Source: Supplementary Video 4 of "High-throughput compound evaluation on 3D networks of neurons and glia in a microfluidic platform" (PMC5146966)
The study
The authors grow human iPSC-derived neurons and astrocytes in Matrigel inside the microfluidic chips of a 96-chip plate, and test whether calcium imaging, neurite outgrowth and cell viability can be used there to evaluate compounds.

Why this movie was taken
It is the medium-only control for the compound-addition recordings. iCell neurons, day 7 in the gel channel, are loaded with the calcium dye Fluo-4 AM; warmer colours mean higher intracellular calcium. One wide-field view (20x, acquired at 20 Hz, bleach-corrected) is shown as a long strip. The part labelled "Baseline" is a 30 s recording; recording was then halted, medium without compound was added to the medium inlet and outlet wells, and recording resumed 30 s after addition ("Medium control"). The pause is not filmed. The printed clock reads 00:00 in the first frame and 00:30 in the last, so it probably restarts for the second part. No scale bar is shown.

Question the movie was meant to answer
How does the calcium activity of the neurons compare before and after medium alone is added?

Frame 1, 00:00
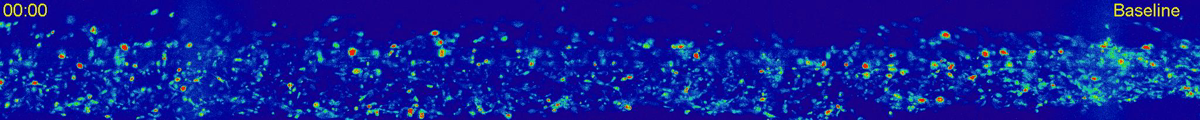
Human iPSC-derived neurons have spent seven days in a Matrigel-filled channel, where they are spread through a 3D gel as a dense band of cell bodies, with a nearly cell-free strip along one side that may be the neighbouring medium lane. In neurons generally, an action potential opens voltage-gated calcium channels. Cytosolic calcium then jumps within a fraction of a second, and pumps and exchangers clear it over about a second or more, so Fluo-4 reports firing as brief flashes in the soma. Synaptic input can spread or synchronise that firing, but whether these young cells are connected is not yet shown.

The experiment asks whether adding medium alone changes this activity, through flow, fresh ions and nutrients, or dilution of secreted factors. Any such effect would have to be separated from a compound's effect.

At the start of baseline, most somata, many of them elongated, carry low to moderate Fluo-4 signal, while a scattered minority, often compact and round, are very bright. These could be neurons caught mid-transient, but also heavily loaded or stressed cells with lasting high calcium; only their behaviour over time will tell. The brighter cluster near one end probably reflects crowded, overlapping cells, since out-of-focus layers add to its signal.

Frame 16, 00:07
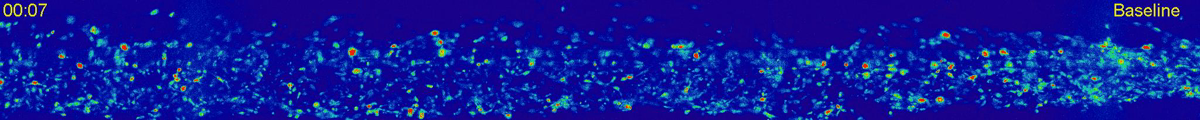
During baseline, activity is cell-by-cell but starts at once: scattered neurons fire while most of their neighbours hold steady. A mid-channel neuron rises within the first two seconds and has lost half of that rise by about 00:06. Near one end of the channel, a soma wedged between two lastingly bright round cells is barely detectable until about 00:06, then is strongly lit by 00:07. At about the same moment another soma steps up toward the opposite, crowded end. Rises within about a second, in one place and without movement of the surrounding cells, fit an action potential or short burst opening voltage-gated calcium channels, though calcium release from internal stores could contribute. The two bright neighbours of the wedged soma barely change, so there is no sign that its signal spread to them.

The very bright somata noted at the start dim only slightly in these seven seconds. That argues against single brief transients and favours sustained high calcium, heavy dye loading or stress, which Fluo-4 intensity alone cannot separate. No wave or network-wide flash appears, so these neurons show no synchrony so far, although silent or weak connections remain possible.

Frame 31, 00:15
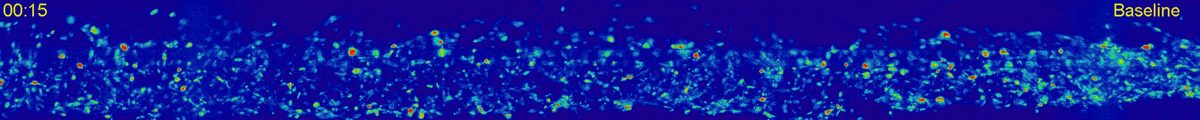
The neurons keep firing singly and out of step, and some now fire again. The soma that lit up between two lastingly bright cells by 00:07 has lost at least half of its rise by 00:15, while those neighbours stay bright. That fits a transient whose calcium is being pumped out or returned to stores. A fall over several seconds is longer than one action potential usually gives, so a burst or store release is plausible.

The mid-channel neuron that fired in the first seconds brightens again at about 00:10 and once more near 00:15, so it is repeatedly active. Another neuron, near the cell-poor margin in mid-channel, is faint at 00:12, then clearly brighter at 00:14 and 00:15. A soma deeper in the gel rises at about the same time, but the cells between them do not follow. Near one end of the channel, a few dim cells gain signal more gradually. This is probably slow calcium drift or weak activity rather than spiking.

The lastingly bright somata lose a few per cent, and no wave crosses the gel. Across the field about three neurons brighten each second, among more than 500 visible somata. Before medium is added, then, activity involves few cells, some of them repeatedly, and is asynchronous.

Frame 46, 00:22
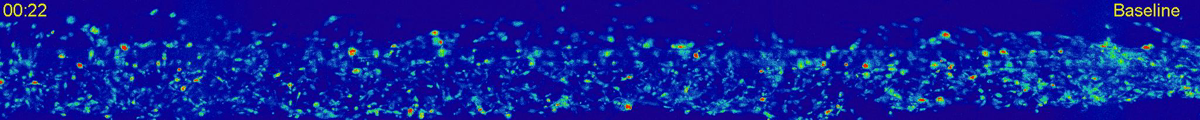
The neurons still fire one by one, with somata far apart reaching high calcium at different moments. The repeatedly active mid-channel neuron reaches its highest level near 00:18 and then decays slowly, and the margin soma that lit up at 00:14 peaks near 00:19 before it also declines. A dimmer mid-channel neuron brightens around 00:17 and has lost much of its rise by 00:19 to 00:20. That shorter event fits a brief burst with calcium entry through voltage-gated channels, then clearance by pumps and exchangers. Nearer one end, another soma is raised by 00:19 and remains so at 00:22, which suggests repeated firing or slower clearance. By 00:22 a soma along the margin opposite the cell-poor strip has also become brighter, with its decay still unseen, and another begins to rise between mid-channel and the crowded end.

Near the end opposite the crowded cluster, one cell gains signal in small steps over several seconds while a lastingly bright neighbour dims slightly. Opposite changes in adjacent cells make a shared focus shift unlikely, and the steps look more like repeated small calcium entries than one slow drift. Neighbours do not follow any of these events, so there is still no visible spread or synchrony before medium is added.

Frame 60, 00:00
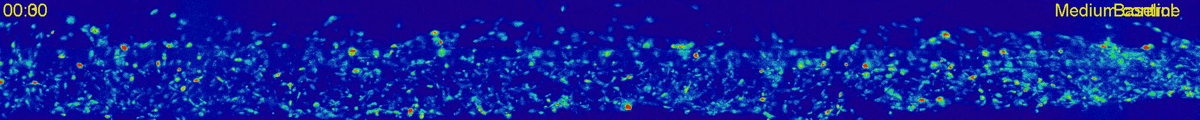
The neurons remain active to the end of baseline. A soma between mid-channel and the crowded end climbs from about 00:22, is bright by 00:24 and stays raised until it starts to fall near 00:29. Near the far edge of the crowded end, another brightens at 00:22 and has lost half of that rise by about 00:26. The soma along the margin opposite the cell-poor strip, raised since 00:22, climbs further and has not yet decayed. Smaller rises occur elsewhere near 00:27. The long plateaus suggest repeated firing or slow clearance rather than single action potentials. Neighbours do not follow, so the activity stays local and unsynchronised.

In the crowded cluster the Fluo-4 pattern is almost unchanged over these seven seconds, which supports sustained calcium or dye loading there. The very bright somata keep dimming slowly: those brightest at the start have lost about a fifth of their display level over 30 s, while other cells rise. Since this happens before any addition, medium cannot be its cause.

The last frame overlays the two labels and clocks, but its cells are almost entirely those of the last baseline moment. It therefore shows neither a response nor whether cells stayed in place through the unfilmed addition, and any response in the first 30 s after addition was missed.

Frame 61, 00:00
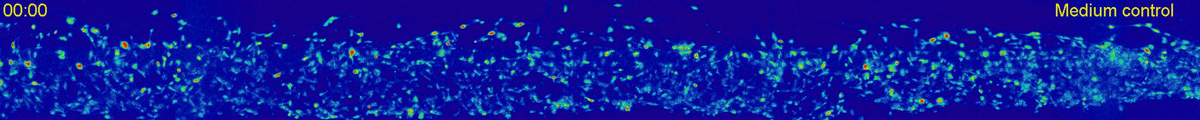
The same neuronal network returns after the unfilmed medium addition with its calcium pattern partly redistributed, but this step spans the pause and cannot be read as firing. Several somata along the cell-poor margin carry more Fluo-4 signal than at the end of baseline, while the crowded cluster near one end is dimmer and more diffuse. Many of the lastingly bright somata are still bright, which fits sustained calcium or heavy dye loading, although two bright somata along the opposite margin have weakened. The neuron between mid-channel and the crowded end that rose late in baseline is still raised, so its calcium either stayed high or rose again unseen.

Cells at the cell-poor edge may have met the fresh medium first, so a modest calcium rise through flow or ionic change is possible. However, the whole field has moved together by a small fraction of a soma's width, and cells along that margin now have sharper outlines and resolved processes, a change not shared by the rest of the gel. A new focal plane or slight tilt of the gel therefore probably explains much of the redistribution. Any effect of medium must be judged from transients within this recording.

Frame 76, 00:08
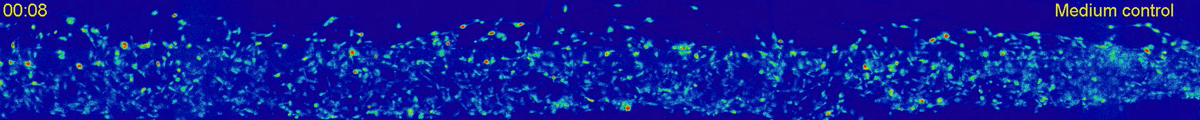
After medium addition the neurons keep firing one by one, and cell positions now hold steady, so these intensity changes are easier to read as calcium than those across the pause. A few somata that start bright fade over the first seconds, which fits calcium being cleared after firing that began before recording resumed. One of them is the neuron between mid-channel and the crowded end that had switched on late in baseline. Part of the difference seen across the pause may therefore have been ongoing transients.

Between 00:04 and 00:05 the mid-channel neuron that fired repeatedly in baseline brightens sharply again, and the soma along the margin opposite the cell-poor strip that rose late in baseline climbs further. Both remain high at 00:08, suggesting repeated firing or slow clearance. In the same second an elongated mid-channel cell, dim until now, triples its signal and then partly decays. The near-simultaneous onsets could be coincidence, because most cells between them do not follow.

Most lastingly bright somata barely change, and no wave appears. Medium has neither silenced nor synchronised the network so far, and it has left previously active neurons able to fire; eight seconds is too short to compare event rates.

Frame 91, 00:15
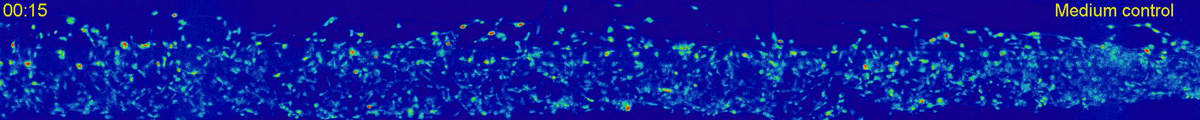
The neurons go on firing as individuals. Around 00:09 several widely separated somata gain Fluo-4 signal within about a second: the elongated mid-channel cell that first fired at 00:04, another beside a lastingly bright soma near one end, and two in and beside the crowded cluster at the other end. The cluster pair has lost most of its rise by 00:11 to 00:12, which fits a short burst followed by calcium clearance. The elongated cell falls and rises again while staying raised through 00:15, so repeated firing explains its plateau better than slow clearance alone. The neuron near the cell-poor margin that fired at 00:14 in baseline fires again, rising from about 00:09, peaking around 00:12 and then dimming.

The shared timing near 00:09 could hint at common drive, but about three neurons brighten in that second, no more than in many others. Most cells between do not join and the decays differ, so coincidence is the better reading. The flashes in the crowded region show that some neurons there can fire, although its diffuse signal barely changes.

Activity clearly persists after medium, in neurons that were also active before it. In this stretch it runs at nearly the baseline pace.

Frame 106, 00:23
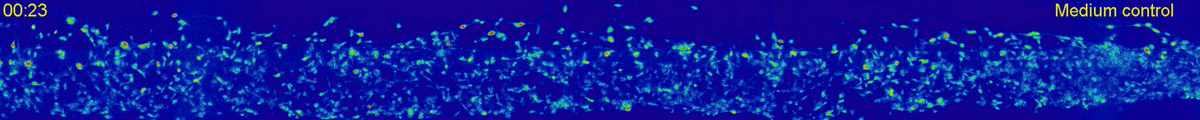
The neurons continue to fire singly, while the elongated mid-channel cell winds down. It is still bright at 00:16, dims from 00:18 in small steps, reaches its lowest level near 00:22 and is rising again by 00:23. Its long plateau therefore looks like a series of bursts with incomplete clearance between them, though store release is also possible. Two other bright somata, well apart, dim more gradually, so part of the persistently bright population does change over seconds.

A soma near the cell-poor margin, the one that peaked around 00:12, rises again to a second peak near 00:20 to 00:21 and is declining by 00:23. Another, nearer the crowded end and the opposite margin, brightens at about the same time and remains partly raised. The similar onset across such a distance, without intervening cells joining, is weak evidence for coupling.

The end of the channel opposite the crowded cluster is also active: one elongated soma brightens at 00:15 and fades by 00:20, a second climbs from 00:17, and a third lights up at about 00:22. The first and third had also fired near that end during baseline. Medium has still produced no lasting, network-wide rise or silencing.

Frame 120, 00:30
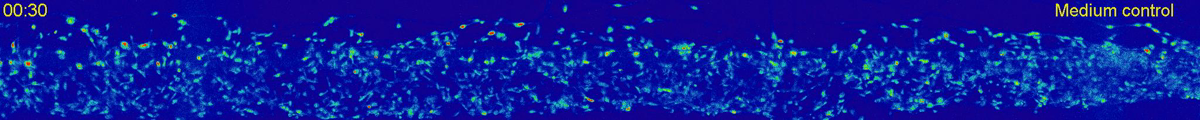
The neurons end the recording as they began it, firing singly. The repeatedly active mid-channel soma brightens sharply by 00:24, stays high until about 00:27 and has lost over half of its rise by 00:29, fitting a burst of several seconds followed by calcium clearance. It fired in the same way before medium. The elongated mid-channel cell also fires again, near 00:24 and 00:28. A bright soma along the margin opposite the cell-poor strip dims over the same period, and another near that margin lights up only at 00:30, so its decay is missed. Neighbours do not follow.

A slower process also appears: about a third of the way along the channel, slender elongated profiles gain Fluo-4 signal along their length from about 00:26 to 00:30, while the bright round cells near them hold steady. Gradual calcium entry or store release is more likely than a single spike, though slight focus drift could contribute.

After medium alone, activity remains confined to few cells and asynchronous, with no lasting network-wide rise or silencing. Rapid rises do not become more frequent: about 58 large ones appear here against 80 in baseline, and rises of at least 40 per cent number 113 against 108. Most of the places firing strongly now also fired in baseline. The first 30 s after addition were not recorded.

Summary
Human iPSC-derived neurons, seven days in 3D Matrigel, fire individually, and only a minority fire within 30 s. Firing normally opens voltage-gated calcium channels, and pumps and exchangers then clear the calcium; Fluo-4 reports both steps. In baseline about 80 large, rapid rises occur at some 45 places among more than 500 visible somata, from the first two seconds to the last. Half of a typical rise is lost in about four seconds, but some somata stay raised for more than ten. In separate patch recordings of iCell neurons, 25% were spontaneously active in the first week (PMC8395001), so activity in a minority is expected at this age.

Across the unfilmed addition, the pattern was partly redistributed and the field shifted slightly. Single-cell transients then continued throughout, including events around 00:04, 00:09, 00:15, 00:20, 00:24 and 00:30. No wave or shared flash crossed the gel in either recording, and onsets did not bunch in time more than chance allows, so functional coupling was not demonstrated.

Many compact somata kept high Fluo-4 signal for seconds, suggesting sustained calcium, heavy loading or stress. As a group they dimmed slowly, so "lastingly bright" in my notes holds only over short intervals.

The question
The neurons behave in much the same way before and after medium alone. Large rises number about 80 before and 58 after, and rises of at least 40 per cent of a cell's own level number 108 and 113, so any change is small and its direction depends on how events are counted. The same neurons are involved: 22 of the 34 places with large rises after medium also had them in baseline, where chance overlap would give two at most. The mid-channel neuron is the clearest case, at baseline 00:02, 00:10 and 00:15 and medium 00:05, 00:11 and 00:24.

In the paper's parallel movies the same count of large rises fell from 40 to 12 after GABA and from 66 to 1 after TTX. Medium therefore does not reproduce the compounds' silencing, and the TTX result suggests that most such transients need sodium-channel action potentials. Those cells also became dimmer and shifted at the pause, so these numbers are rough. The pattern change between baseline 00:29 and medium 00:00 includes displacement and a probable new focal plane, so it is not clean evidence of a response. Anything in the first 30 s after addition was missed.

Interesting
First, a small set of neurons fires again and again while most stay silent. They may be the more excitable or more mature cells, or those with least inhibition; separate work describes iCell neurons as mostly GABAergic, with inhibitory tone developing after the first week (PMC8395001). Confidence is high in the repetition, low in the cause. Longer recordings with a GABA-A blocker and staining of the active cells would test this.

Second, some somata stay raised for many seconds, such as the elongated mid-channel cell from 00:09 to 00:18 after medium. Its repeated small re-rises favour a series of bursts, with slow clearance or store release also possible. Confidence is high in the duration, moderate in repeated bursts. Patch recording during imaging, tetrodotoxin and store depletion would separate these.

Third, the brightest somata dim during each recording, by about a fifth in baseline, and the same happens in the baselines of the GABA and TTX movies to a lesser or similar degree. It therefore does not need medium. Calcium may recover after illumination onset or handling; residual bleaching could also explain it. Confidence is high in the dimming, low in its cause. Ratiometric calcium imaging with a viability dye and varied light dose would test this.

Fourth, somata at the cell-poor margin are brighter after the pause. Cells nearest incoming medium may sense flow or ionic change, but their outlines also became sharper while those elsewhere did not, so focus is the stronger explanation. Continuous volumetric imaging through addition, with a calcium-insensitive marker, would test it.

